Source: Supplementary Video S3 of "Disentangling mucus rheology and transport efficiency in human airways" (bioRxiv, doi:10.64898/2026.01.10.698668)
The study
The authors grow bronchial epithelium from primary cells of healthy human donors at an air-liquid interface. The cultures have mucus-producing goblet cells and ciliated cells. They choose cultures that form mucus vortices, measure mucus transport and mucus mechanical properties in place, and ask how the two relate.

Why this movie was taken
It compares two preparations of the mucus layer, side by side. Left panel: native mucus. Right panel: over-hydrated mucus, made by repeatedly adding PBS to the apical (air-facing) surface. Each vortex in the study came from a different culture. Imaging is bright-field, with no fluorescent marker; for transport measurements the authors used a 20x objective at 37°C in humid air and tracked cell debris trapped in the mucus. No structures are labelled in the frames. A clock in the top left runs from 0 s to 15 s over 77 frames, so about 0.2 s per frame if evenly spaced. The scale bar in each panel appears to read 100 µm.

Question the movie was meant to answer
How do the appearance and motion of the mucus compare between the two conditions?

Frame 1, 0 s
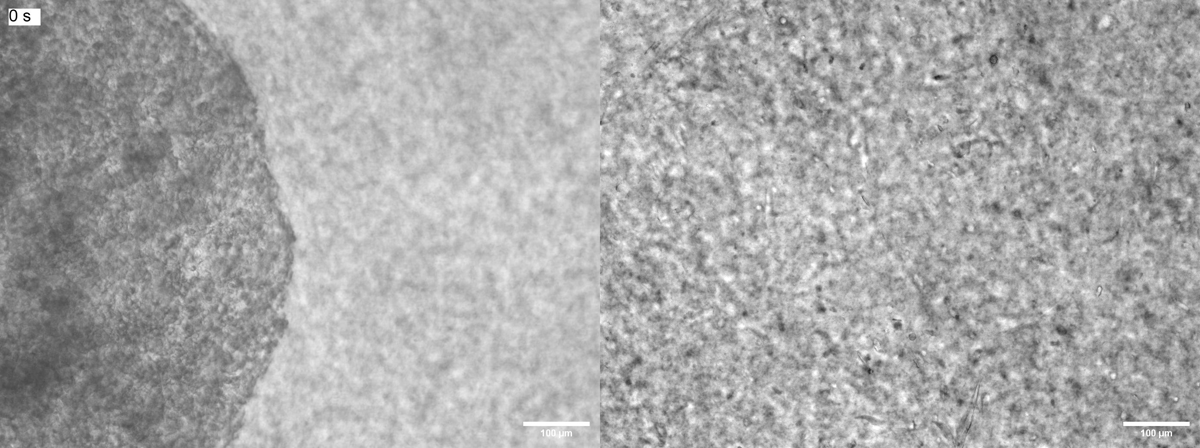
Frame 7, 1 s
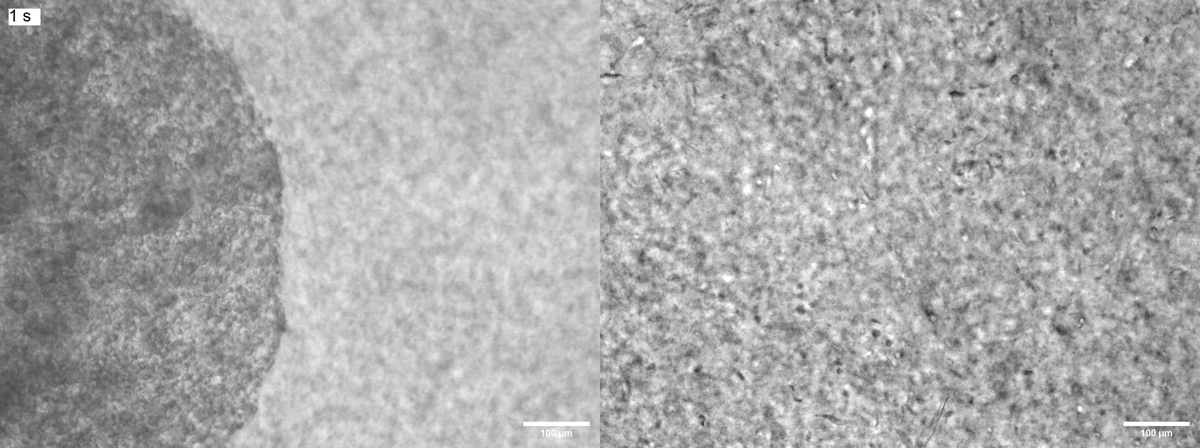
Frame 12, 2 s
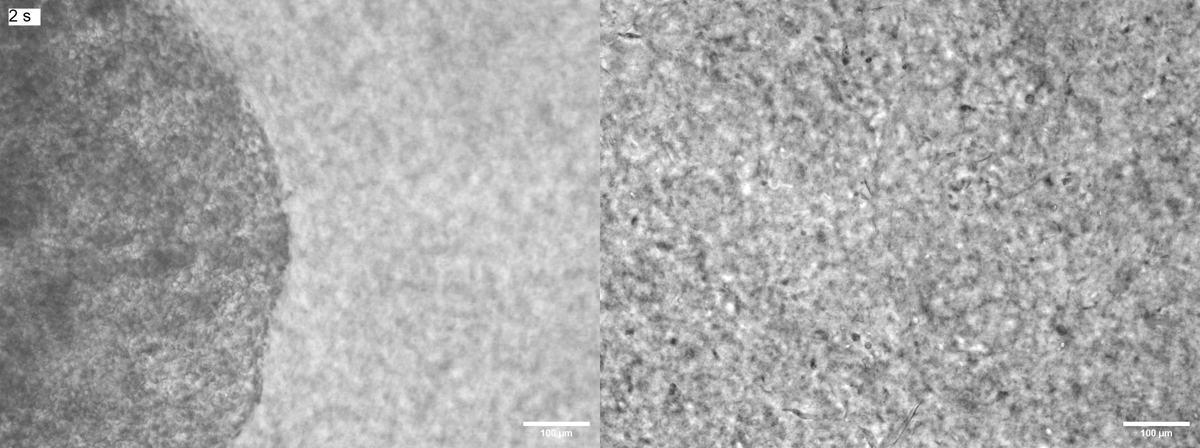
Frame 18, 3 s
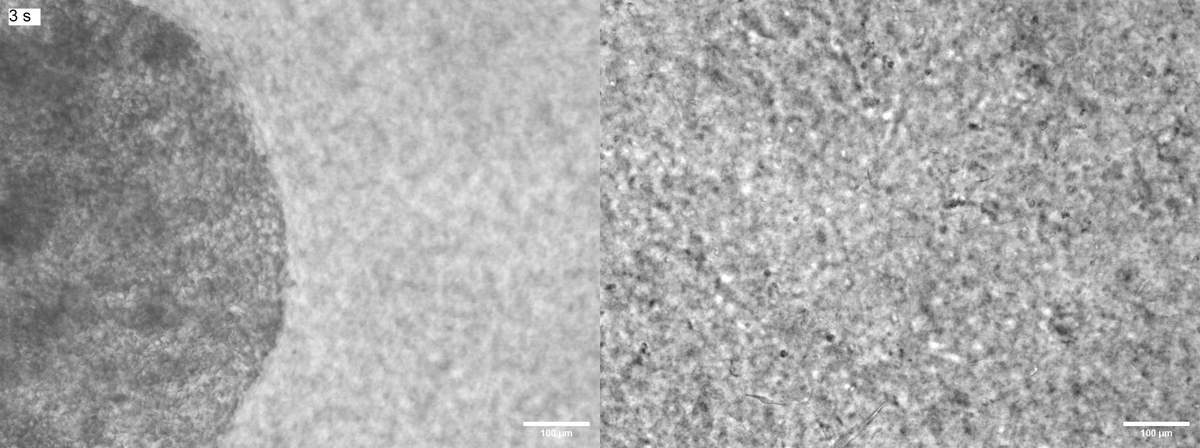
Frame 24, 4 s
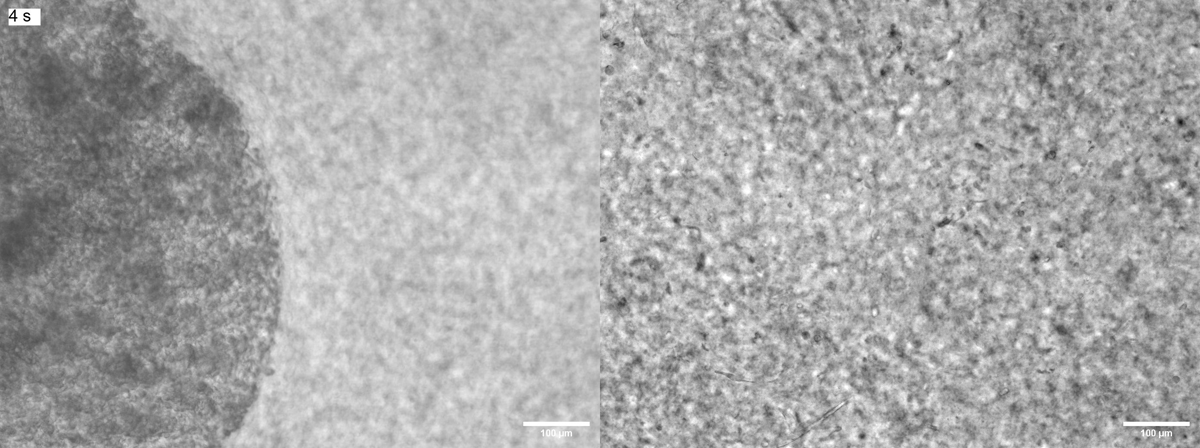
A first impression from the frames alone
Two pieces of debris cross orbits in opposite directions while the layer rotates. Seen: the dark clump went from about 330 to about 100 µm from the estimated centre, and the branched strand went from about 130 to about 220 µm, during about 120° of turning. Distances between debris also changed, so an error in the centre alone cannot explain it. Inference: diluted mucus may exchange material radially, either because cilia point slightly inward and drive a lower layer in while upper liquid returns outward, or because the streamlines are oval or off-centre. Oval orbits would be reversible, with no net mixing. Either way, a vortex that looks like simple rotation could sort or gather debris, which a transport speed alone would miss.

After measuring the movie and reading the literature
Debris in one diluted vortex circles different centres
In the one watered-down mucus vortex filmed, neighbouring pieces of debris circle different centres at nearly the same turning rate, probably because they lie at different heights, so most of their apparent drift in or out is not true spiralling.

No z-stack and no second over-hydrated movie exist here, so height is inferred and generality is untested.

The first reader saw two pieces of debris crossing orbits in opposite senses. The pixels confirm it. The dark clump moved from 310 to 97 µm from the centre and the branched strand from 123 to 230 µm, while the centre stayed put. Of 197 tracks, 19 moved inward and 39 outward by more than 50 µm.

The meaning differs from radial sorting. Of 51 tracks that strongly depart from common rotation, 40 depart in one direction, down the image. Down is inward above the centre and outward below it: 13 of 19 inward tracks lie above, 34 of 39 outward tracks below. The two drifts are largely one displacement seen from two sides, and rotation plus a uniform offset is rotation about another centre.

No flat flow explains this, because neighbours move differently at the same moment. One constant per object does. With tracks fully held out, it leaves 36% of the residual unexplained against 79% for a steady flat flow, improving 126 of 170 tracks. Groups sorted by it turn at one rate about centres from x = 311 to 238 px.

Appearance suggests that the constant is height. Bright-field debris commonly switches between bright and dark across focus. Polarity was not used in the motion fit, yet predicts it (rho -0.51). 26 of 28 bright tracks go up and 95 of 150 dark tracks go down, and the relation persists within each class. The centres of the two classes have separate intervals. A layer sheared around a tilted axis is the best reading.

Several results do not fit. The clump keeps about 87 µm of inward drift even about a shifted centre. Sharpness carries no signal. Two of five groups expand slightly, so a weak spiral remains possible. Over a third of dark tracks go against the sign. The movie is too short to see orbits close.

The native vortex in S2 is concentric, with about a third of the relative motion per angle turned. S5 shows a suggestive effect at t0 and none at 3 h. Dilution as the cause is therefore not established.

The paper treats all eleven vortices as solid bodies. That suits S2, not this example. Height-dependent mucus speed is known (PMC13635642); a differing rotation centre I did not find. A z-stack of beads through a diluted vortex would settle it.

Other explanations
Radial exchange (inward-pointing cilia with an outward return): about 0.1 as main cause. It predicts in or out at every azimuth for a given layer; instead 13 of 19 inward and 34 of 39 outward tracks lie on opposite sides of the centre. For it: two of five bins have divergence 0.0022-0.0028 per frame, CI above zero, about 9-11% radius growth over the movie; the other three include zero. A weak spiral is not excluded.

Bright and dark object types slipping differently at one height: about 0.1. Weakened by the correlation within each class, but not excluded without a z-stack.

Oval or off-centre orbits in one 2D flow: about 0.05. Ovality is real (strain 0.004-0.006 against omega 0.028), but one 2D field leaves about 80% unexplained and cannot give simultaneous differences between neighbours.

Moving vortex centre: about 0.03. Stable over thirds; a time-varying field barely helps.

Tracking or codec artefact: about 0.02. A closely similar tracker gives concentric orbits in S2.

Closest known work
Nearest: PMC13635642 (passages opened): third-harmonic imaging of debris in human airway cultures at 55-85 µm shows a speed gradient with height, all in the same direction. Same: motion that changes with height in mucus. Left as new: a vortex whose rotation centre differs between debris while turning rate does not.

PMC4975472 (passages opened): axisymmetric swirl model, velocity linear in height, secondary radial flow. Same: height-dependent swirl. Differs: symmetry forces one centre at all heights.

PMC5799192 (passages opened): mucus patches rotating at constant angular velocity and dilute beads circling on washed epithelium; no depth resolution in the passages read.

PMC12779159, PMC7242329, PMC5845650: abstracts only.

Seven searches (31-34, 38-40) found no vortex centre that shifts with height.

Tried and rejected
A single affine field; steady and time-varying cubic 2D fields; moving centre by thirds. Sharpness as a height proxy: no correlation. Native left panel as internal control: two trackers gave no usable tracks and correlation gave grid-like false peaks, so untested, not negative. Return to the starting radius after a full turn: not testable, the movie covers only about 122 degrees.

